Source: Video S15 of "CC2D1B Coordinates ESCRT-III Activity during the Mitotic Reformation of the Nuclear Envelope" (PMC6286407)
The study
The authors use live imaging of human cell lines, with siRNA silencing, to ask what CC2D1B, a protein of the Lgd/CC2D1 family that binds ESCRT-III proteins, does while the nuclear envelope re-forms at the end of cell division.

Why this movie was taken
To follow spindle microtubules and an ESCRT-III subunit in the same dividing cells. HCT116 cells stably express mCherry-tubulin (microtubules, shown red/orange) and CHMP2A-L-GFP (the ESCRT-III subunit CHMP2A joined to GFP by a flexible linker, shown green). Three sequences play one after another, each labelled at top left: control siRNA (siCtrl), then siRNA against Spastin, a microtubule-severing enzyme (from 14 s of playback), then siRNA against CC2D1B (siCC2D1B, from 25 s). Spinning disk confocal, 100x objective, one image every 15 s. No clock or scale bar is visible in the frames supplied.

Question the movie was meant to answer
How do the microtubules and the CHMP2A signal change over time and in position as the cells divide, and do they differ between the three treatments?

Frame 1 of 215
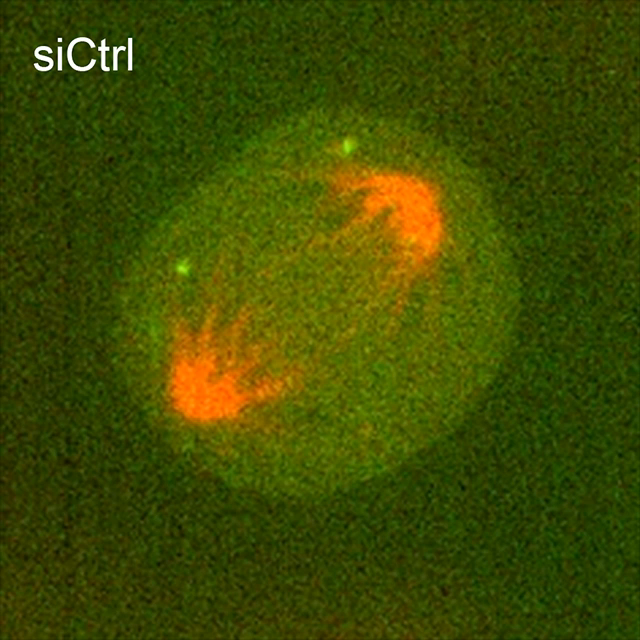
This control HCT116 cell is in anaphase, pulling its two chromosome sets apart before it rebuilds a nuclear envelope around each. mCherry-tubulin is concentrated in two well-separated polar arrays whose thick, splayed bundles point toward the midzone, as expected of shortened kinetochore fibres. Only faint microtubules cross between them, so a compact central spindle has not yet formed, and the cell is still round with no furrow. The chromosomes are unlabelled; they probably lie at the inner ends of those bundles.

From other work, ER-derived membrane then spreads over each chromatin disc, but spindle microtubules still pierce it. ESCRT-III subunits, including CHMP2A, assemble at these openings, where they help seal the membrane and recruit Spastin to sever the microtubules. CC2D1B binds ESCRT-III proteins and could control when or where they assemble, so the test is whether losing it, or losing Spastin, uncouples CHMP2A recruitment from microtubule removal.

For now CHMP2A-L-GFP is mostly diffuse in the cytoplasm, consistent with soluble, unassembled subunits. Two bright puncta lie near the cell periphery, away from the presumed chromatin, and may be endosomal. No CHMP2A has gathered where the polar bundles end, so visible recruitment to the reforming envelope has not begun.

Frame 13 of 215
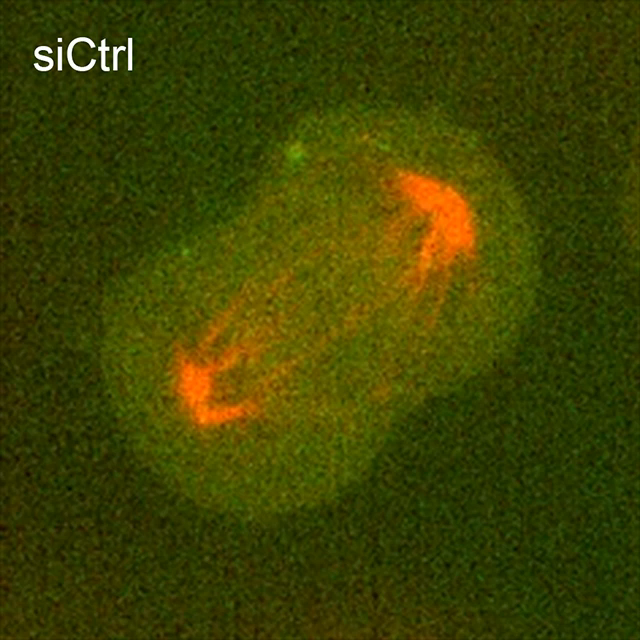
The control cell has moved from chromosome separation into late anaphase and started cytokinesis. It lengthens along the spindle axis and the cortex indents at the equator, first on one flank and then on both. The poles move only slightly further apart, so this is modest anaphase B elongation.

The spindle is being remodelled as well. The polar arrays, especially the lower one, lose their dense, splayed mass, while thin microtubule bundles become clearer across the midzone. Kinetochore fibres are probably depolymerising as interpolar microtubules are bundled into a central spindle. In other animal cells, that midzone delivers centralspindlin and Ect2, activating RhoA and the actomyosin ring, which would explain an equatorial furrow here.

CHMP2A-L-GFP remains diffuse, with no foci or rims beside the presumed chromatin. Its peripheral puncta shift and dim, as mobile endosomes leaving the focal plane might. Furrowing has therefore begun before any detectable CHMP2A recruitment to the envelope, and the thinning of polar bundles so far needs no visible CHMP2A assembly.

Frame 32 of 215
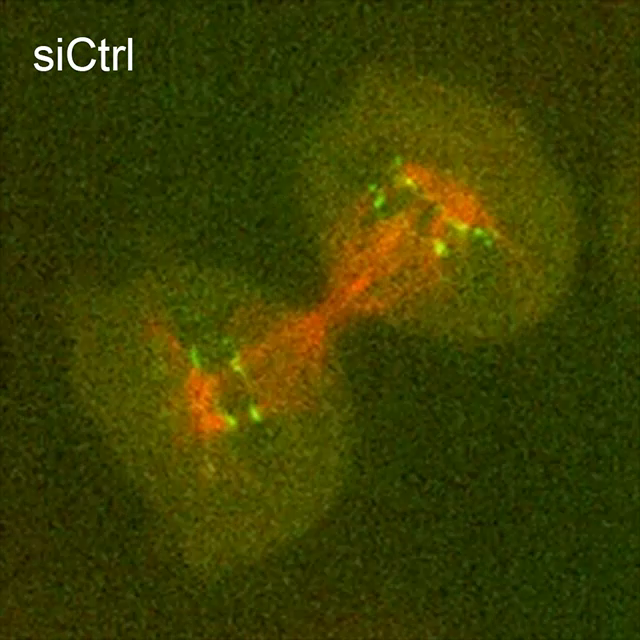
The control cell now recruits CHMP2A to what is probably the reforming nuclear envelope, while its furrow closes around the central spindle. CHMP2A-L-GFP foci appear first beside the upper polar array, once the furrow is already deep, then in both daughters. They multiply around the presumed chromatin and later also line its midzone-facing side. Discrete foci, rather than a continuous rim, fit local ESCRT-III assembly at remaining membrane openings.

Several foci touch microtubules. In the lower daughter, foci lie along a bundle leaving the pole, which then shortens, and a gap opens between the polar array and the midzone microtubules. Spastin severing at these sites could explain this, but ordinary depolymerisation could too, and polar tubulin persists.

Meanwhile the interpolar bundles thicken and the ring gathers them into a narrow bridge. CHMP2A has no visible focus there; ESCRT-III's known role in abscission usually comes later.

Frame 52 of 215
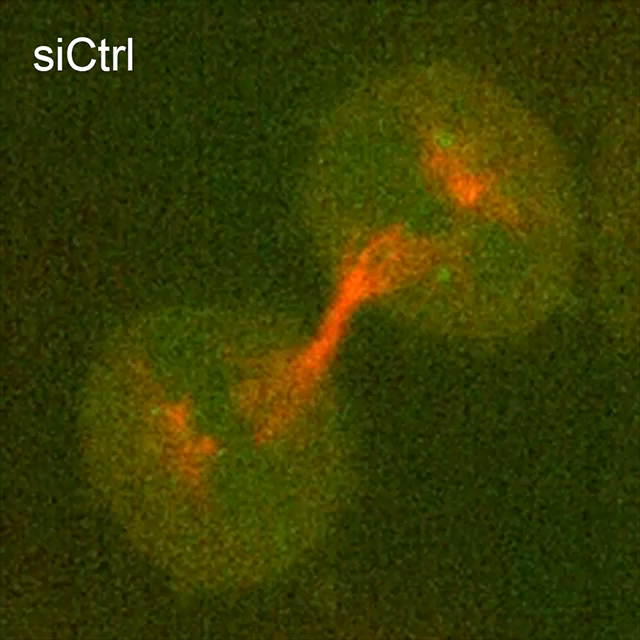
The control daughters complete most of a transient round of CHMP2A assembly, probably as their nuclear envelopes seal. The foci first draw in toward the spindle axis, and in the upper daughter they encircle a small gap between polar array and midzone bundles. They then fade within about two minutes, slightly earlier in the lower daughter, leaving diffuse CHMP2A and a few faint puncta. VPS4 disassembles ESCRT-III polymers in other work (PMC12607486), which would explain this loss better than bleaching, since the cytoplasmic signal persists.

Microtubules begin to clear over the same period, but less completely. Tubulin-poor bands that probably mark the nuclei open between pole and midzone, while the polar arrays shrink to compact remnants that stay bright after most CHMP2A has gone. The gap between pole and midzone suits Spastin severing at the envelope, but does not prove it, and the remnants need some further route of removal or more time.

The furrow meanwhile packs the interpolar microtubules into a dense intercellular bridge. CHMP2A is still not concentrated there, so abscission assembly has not visibly begun.

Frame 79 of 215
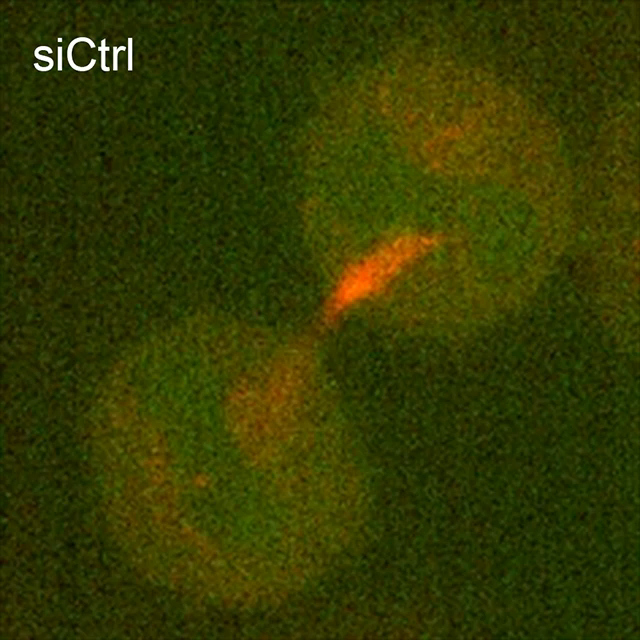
The control daughters finish dismantling their polar microtubules and enter an early interphase-like state. The compact polar remnants fade to faint patches, several minutes after the main CHMP2A round ended, while broad, tubulin-poor nuclear regions become clearer, curving around the inner ends of the midzone bundles. Their exclusion of tubulin fits a sealed, import-competent envelope, though no marker tests this directly. CHMP2A-L-GFP stays diffuse there, so it is not excluded as tubulin is. One small tubulin spot persists by the lower nucleus, perhaps a centrosome or leftover microtubule stub.

The upper daughter still assembles a few weak CHMP2A foci, at two kinds of place. Some flicker around the polar remnant and vanish as it dissolves; others come and go at the inner tip of the bridge microtubules, against the nucleus, and outlast the remnant. These could be the last openings, or passing endosomes.

The intercellular bridge narrows and dims at its centre and lower side, but stays dense in the upper daughter. Local depolymerisation or tilt out of focus could explain this; without CHMP2A enrichment or visible separation, it is not evidence of abscission. The control baseline is thus a brief CHMP2A assembly, followed within about five minutes by near-complete loss of polar microtubules.

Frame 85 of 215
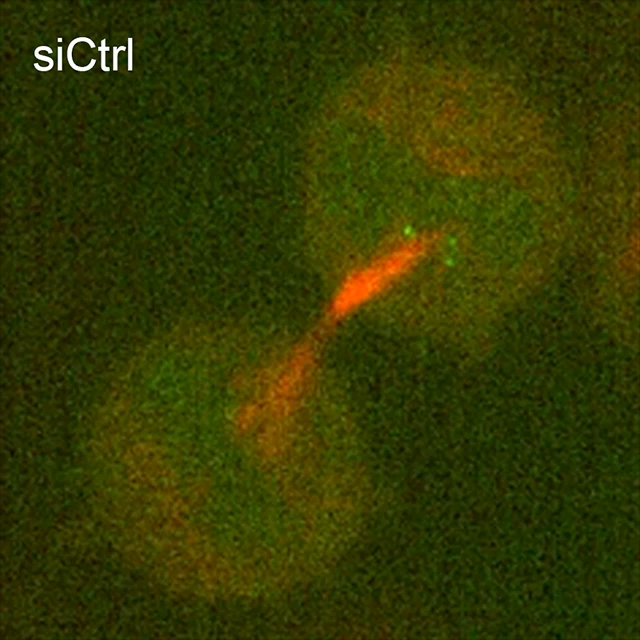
The upper control daughter again gathers CHMP2A-L-GFP puncta where the inner end of its bridge microtubules lies against the nucleus, the place where weak foci have already come and gone. One appears on the bundle's flank, brightens and persists near its tip; fainter ones follow just beyond. Repeated appearance at one site favours late ESCRT-III assembly on the midzone-facing envelope, where bundles still need clearing. Endosomes travelling along the microtubules remain plausible, since the fainter puncta change position between images. The adjacent bundle shows no abrupt severing, so these puncta have no visible effect on it yet.

The lower half of the bridge regains a distinct bundle, so its earlier dimming was probably tilt out of focus rather than depolymerisation. The two arms now taper toward a thin, dim centre, consistent with a maturing midbody. CHMP2A is not enriched there, so abscission assembly remains undetected. The tubulin spot beside the lower nucleus fades, while the nuclei otherwise stay tubulin-poor.

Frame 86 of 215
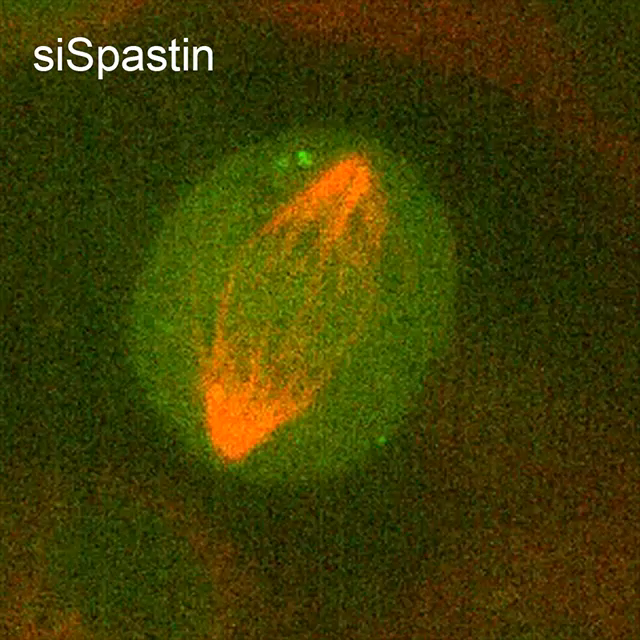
The movie now moves to a different cell, treated with Spastin siRNA and caught in anaphase, so nothing here continues from the control daughters. This cell has built a bipolar spindle and, judging by its two well-separated, splayed polar arrays, is already pulling its unlabelled chromosomes apart. Spastin depletion, whose extent the frames cannot show, has therefore not blocked spindle assembly or, apparently, anaphase onset. Thin microtubules span the midzone, including a long bundle bowing along one flank, but they are not yet compacted into a central spindle, and the cortex shows no furrow.

CHMP2A-L-GFP is diffuse, with a few peripheral puncta, probably endosomal, and no foci at the inner ends of the polar bundles. The starting point thus resembles the control's. If Spastin does the severing, CHMP2A should still arrive, but microtubules should persist at its foci, perhaps prolonging them; if ordinary depolymerisation suffices, clearance should look normal.

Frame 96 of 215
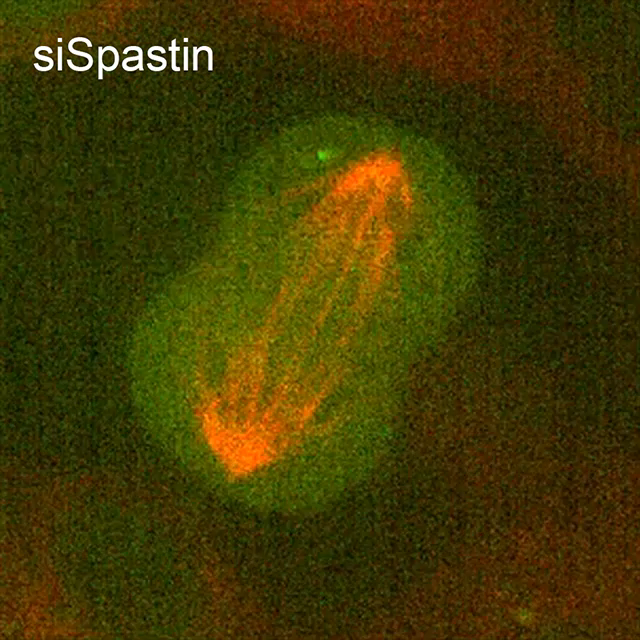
The Spastin-depleted cell passes from anaphase into early cytokinesis much as the control did. It pushes its poles slightly further apart and lengthens, while its equatorial cortex indents, more obviously on one flank at first and then on both. Losing Spastin therefore has not visibly hindered anaphase B or furrow initiation in this cell.

The spindle is also reorganising. Both polar arrays lose density and open into separate bundles, while straighter microtubule bundles emerge across the midzone and draw toward the spindle axis. The bundle that bowed along one flank no longer spans it, through depolymerisation or movement out of focus. Kinetochore fibres are probably shortening while interpolar microtubules are bundled, so this early thinning seems not to need full Spastin levels.

CHMP2A-L-GFP remains diffuse, with one persistent peripheral punctum and no foci near the presumed chromatin. As in the control, furrowing starts before visible CHMP2A recruitment, so the stage where severing should matter has not yet arrived.

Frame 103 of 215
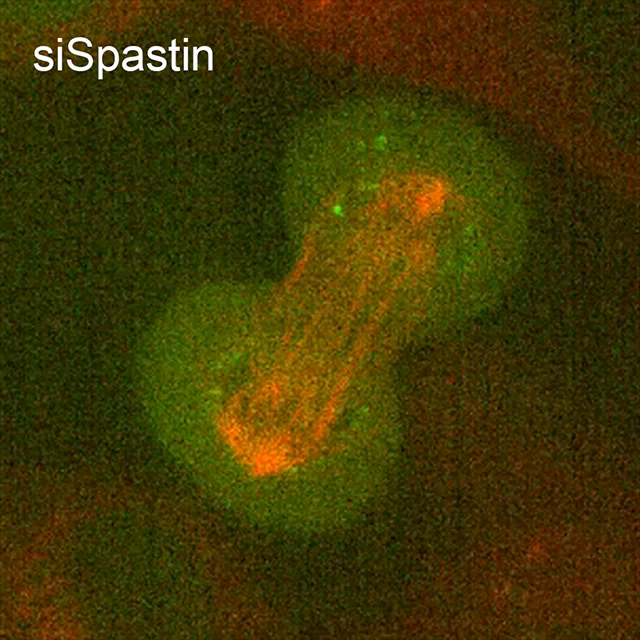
The Spastin-depleted cell begins gathering CHMP2A into foci while its furrow deepens from both flanks, the same order as in the control. After one faint focus beside the upper polar array, CHMP2A-L-GFP puncta appear almost together in both daughters, when the waist is again about half its starting width. This near-synchrony suggests mitotic-exit timing, and fits CHMP2A acting upstream of Spastin. Most foci lie to either side of the polar arrays, probably near the chromatin edges, rather than on the dense microtubules. They could be early envelope sites, but without a membrane or chromatin marker some may be endosomes.

The poles hold a steady distance, so anaphase B has probably ended. The upper array shrinks and fades, while the lower keeps a broad, splayed mass. Straight interpolar bundles fill the midzone, and the furrow begins to squeeze them together. Substantial polar tubulin remains, but recruitment has only just started, so this is not yet evidence of delayed severing.

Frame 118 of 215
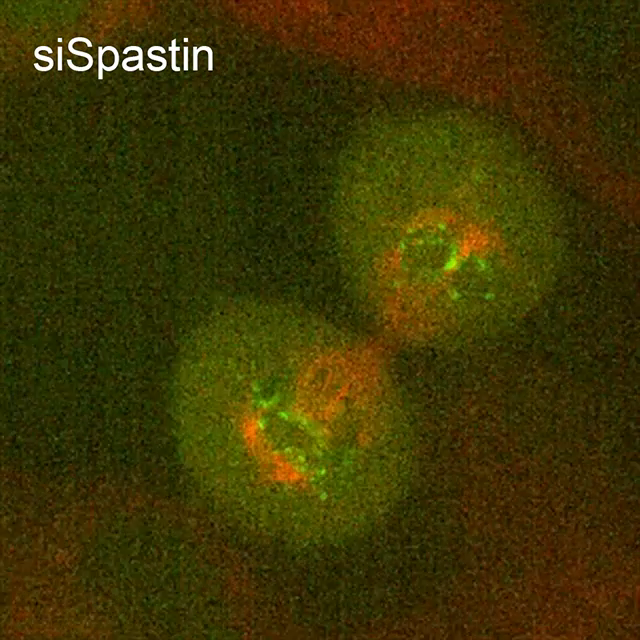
The Spastin-depleted cell now builds a full CHMP2A assembly in each daughter, so recruitment does not visibly require normal Spastin levels, as expected if CHMP2A acts upstream. Scattered foci on either side of the spindle multiply and draw inward. In the upper daughter they form a beaded ring, brightest where it meets the polar microtubules; the lower daughter follows later, adding foci on its midzone-facing side until they outline an oval. Both outlines enclose tubulin-poor space, probably part of the reforming nucleus or a gap in its envelope. This makes an endosomal origin less likely for most foci.

Microtubules are already separating into polar and midzone populations, but dense polar tubulin persists against the CHMP2A sites. That could reflect reduced severing, yet control remnants also stayed bright at this stage and outlasted the foci by several minutes, so how long polar tubulin lasts after recruitment will be the better test.

The furrow meanwhile closes rapidly, squeezing the interpolar bundles into a narrow bridge. Its centre is dim, perhaps out of focus, and has no CHMP2A enrichment.

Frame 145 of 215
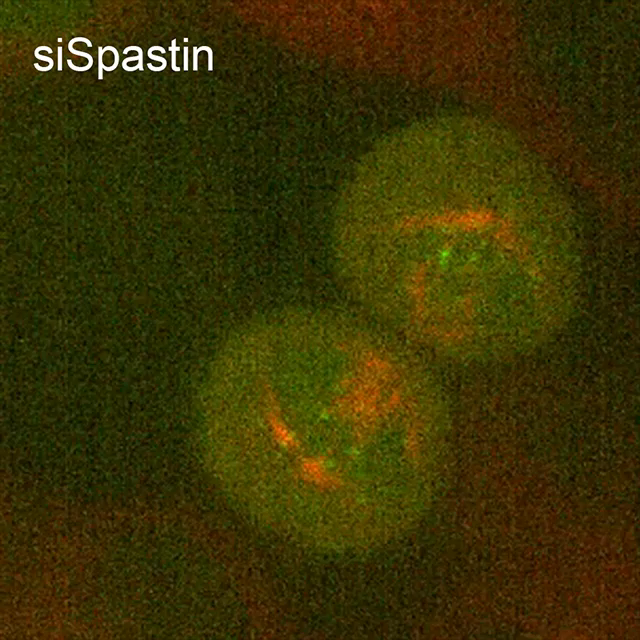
The Spastin-depleted cell winds down its CHMP2A assembly, but slowly. The upper daughter's ring narrows along the spindle axis, collapses into a cluster and leaves a few puncta; the lower daughter's oval breaks up and dims to faint foci. Several foci thus persist longer after recruitment began than most did in the control. Slow microtubule removal may delay sealing and ESCRT-III disassembly, though one cell per condition cannot establish this.

Microtubules still clear from the space between pole and midzone. In the upper daughter, bundles run past the ring's flank toward the midzone, then this link is lost, so residual Spastin or depolymerisation must suffice. Polar tubulin, however, stays dense, reshaped into curved bands along the pole-facing side of the tubulin-poor, presumed nuclei, where the control's shrank to compact remnants and faded. That supports incomplete clearance.

Furrowing is essentially complete, but the midzone arrays remain broad inside the daughters, especially the lower, and the bridge centre is no longer visible, probably out of focus. Abscission cannot be judged.

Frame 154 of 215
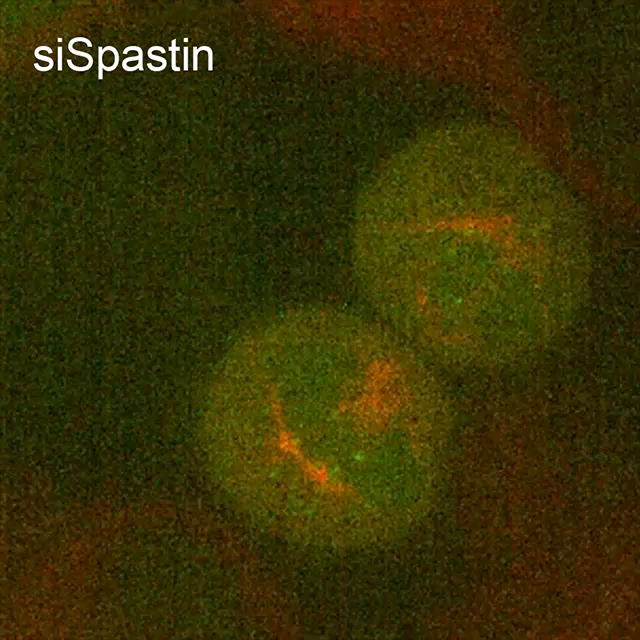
The Spastin-depleted daughters have nearly finished disassembling CHMP2A but still keep polar microtubules about 13 minutes after recruitment began, when the control's had already faded to traces. In the upper daughter, the brightest CHMP2A-L-GFP focus, just inside the polar band, holds for most of the interval and then fades, while a smaller one lingers nearer the midzone. The lower daughter keeps a few weak puncta, including transient ones on the cytoplasmic side of its polar band, which may be endosomal.

The lower band stays bright and its two patches merge into a thin, continuous arc along the presumed nucleus; the upper band dims and frays but remains. CHMP2A also left before the last polar microtubules in the control, so that order alone is not abnormal; perhaps the envelope seals with them lying outside it. The difference is that both processes are drawn out here, which supports slow, incomplete clearance rather than full stability.

The midzone arrays also shrink, the upper to traces and the lower to a compact patch indenting the tubulin-poor nucleus. The bridge remains unresolved.

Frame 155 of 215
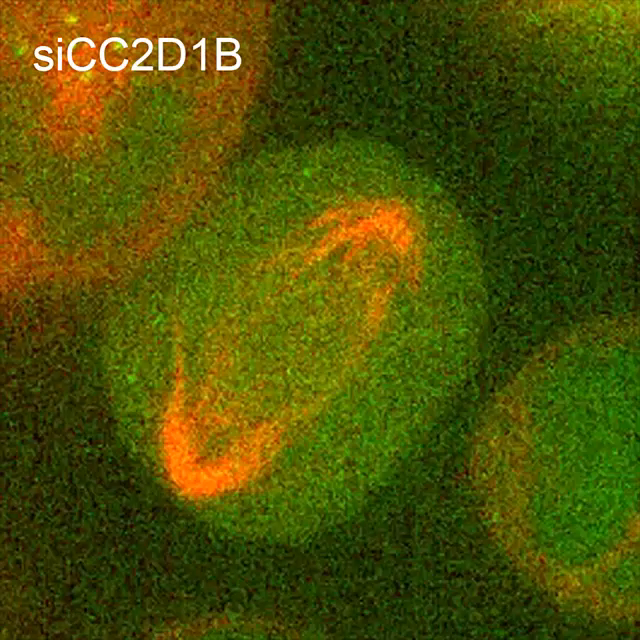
The movie now switches to a third cell, treated with CC2D1B siRNA and also in anaphase. It has assembled a bipolar spindle and apparently begun separating its unlabelled chromosomes: mCherry-tubulin forms two widely spaced polar arrays whose flanks curve toward the midzone, probably around the chromatin. CC2D1B depletion, whose extent the frames cannot show, has not prevented these steps. Only faint microtubules cross the midzone, and the cortex shows no clear furrow, so the stage roughly matches the other two starting points.

CHMP2A-L-GFP is diffuse with a few weak peripheral puncta, probably endosomal, and has not gathered at the polar bundles. If CC2D1B restrains CHMP2A, foci could come early, before furrowing; if it promotes orderly assembly, they could come late or be abnormal. Either could disturb microtubule clearance.

A neighbouring interphase cell has a tubulin-poor nucleus containing diffuse CHMP2A-L-GFP, which supports reading the earlier tubulin-poor regions as nuclei.

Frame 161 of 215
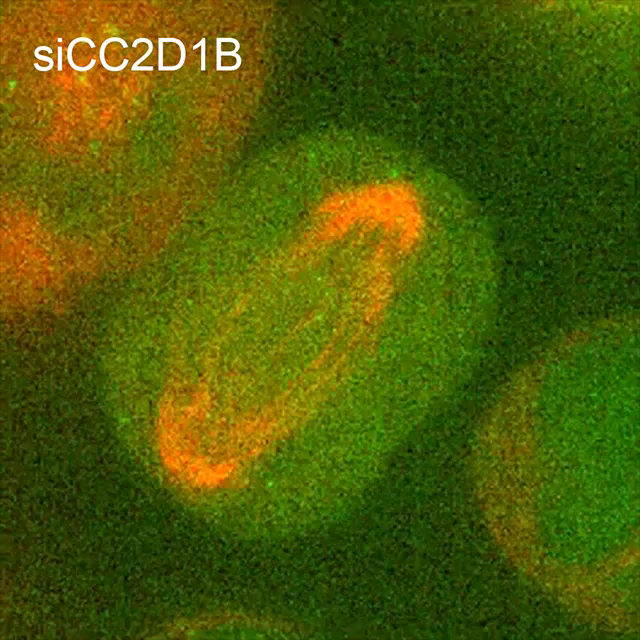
The CC2D1B-depleted cell is moving toward late anaphase, reorganising its spindle while CHMP2A stays unassembled. Thin interpolar bundles become clearer across the midzone, especially along one flank, where they form curved tracks running between the two arrays. The lower array loses the long bundle that projected from its outer flank, and the upper one changes from splayed bundles into a denser cap. Kinetochore fibres are probably shortening as midzone microtubules are bundled, though a small focus shift could add to these changes. The poles barely move further apart, and the equatorial cortex shows no definite furrow.

CHMP2A-L-GFP remains diffuse, with no foci at the inner ends of the polar bundles. A small punctum shifts position near the cortex beyond the upper pole, more like an endosome than an envelope site. Losing CC2D1B has therefore not triggered visible CHMP2A assembly at this stage, but recruitment in the other cells came only after furrowing, so premature recruitment before furrowing is still possible.

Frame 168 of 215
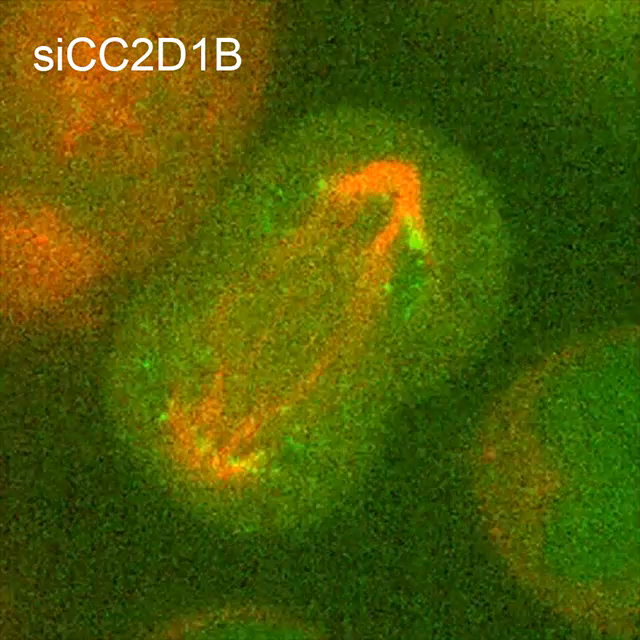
The CC2D1B-depleted cell starts assembling CHMP2A almost as soon as it begins to furrow, whereas the other two cells waited until the furrow was already deepening. Here the equator shows only a shallow indentation, mainly on one flank, and the interpolar bundles remain widely spread. Relative to furrowing, recruitment is therefore early, which supports CC2D1B restraining ESCRT-III assembly, though this is one cell and furrow timing itself could vary.

CHMP2A-L-GFP appears first as weak patches flanking the upper array. A brighter focus then forms at the tip of one splayed polar bundle and grows into an elongated cluster beside a tubulin-poor patch, probably the chromatin edge. The lower array follows, with foci overlapping its bundles. A brief bright punctum near the cortex is more likely an endosome.

The upper pole moves slightly outward and its array becomes a dense hook, while the lower array frays and thins. CHMP2A thus meets a still largely intact spindle, so any effect on microtubule clearance remains to be seen.

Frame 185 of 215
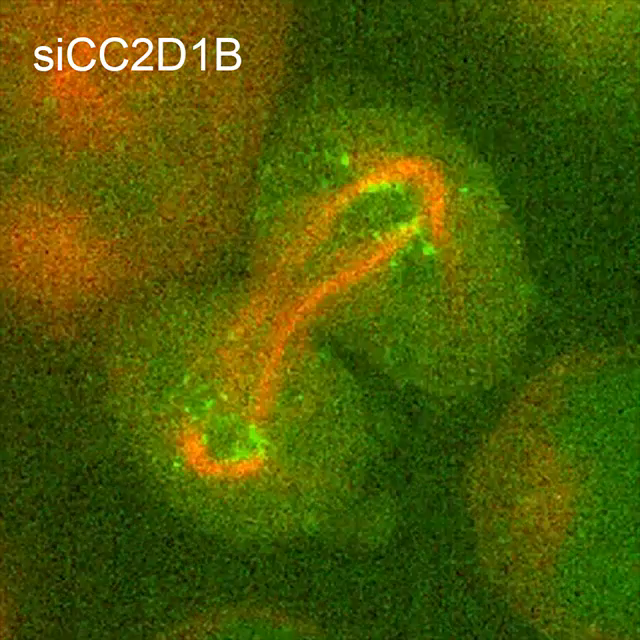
The CC2D1B-depleted cell builds a strong CHMP2A assembly in both daughters before its furrow closes, and the spindle stays partly connected through it. CHMP2A-L-GFP foci enlarge into clusters at the ends of the lower polar array and along the upper array's inner edge, overlapping microtubules. They then outline tubulin-poor ovals, probably reforming nuclei or gaps between chromatin lobes, and are thinning by the end. Much of this build-up precedes deep furrowing, which strengthens the case for early recruitment, though not for CC2D1B acting directly.

Microtubule removal does not keep pace. The lower daughter condenses its polar array into a bright cup, mostly separated from the midzone, whereas the upper daughter keeps a dense hook whose bundles run along the oval's flanks toward the midzone. CHMP2A may be assembling without effective severing, but the control also had bright polar remnants this soon after recruitment, so how long they last is the better test.

The furrow, deepening mainly from one flank, gathers interpolar microtubules into a thick, curved bundle without CHMP2A enrichment at its middle.

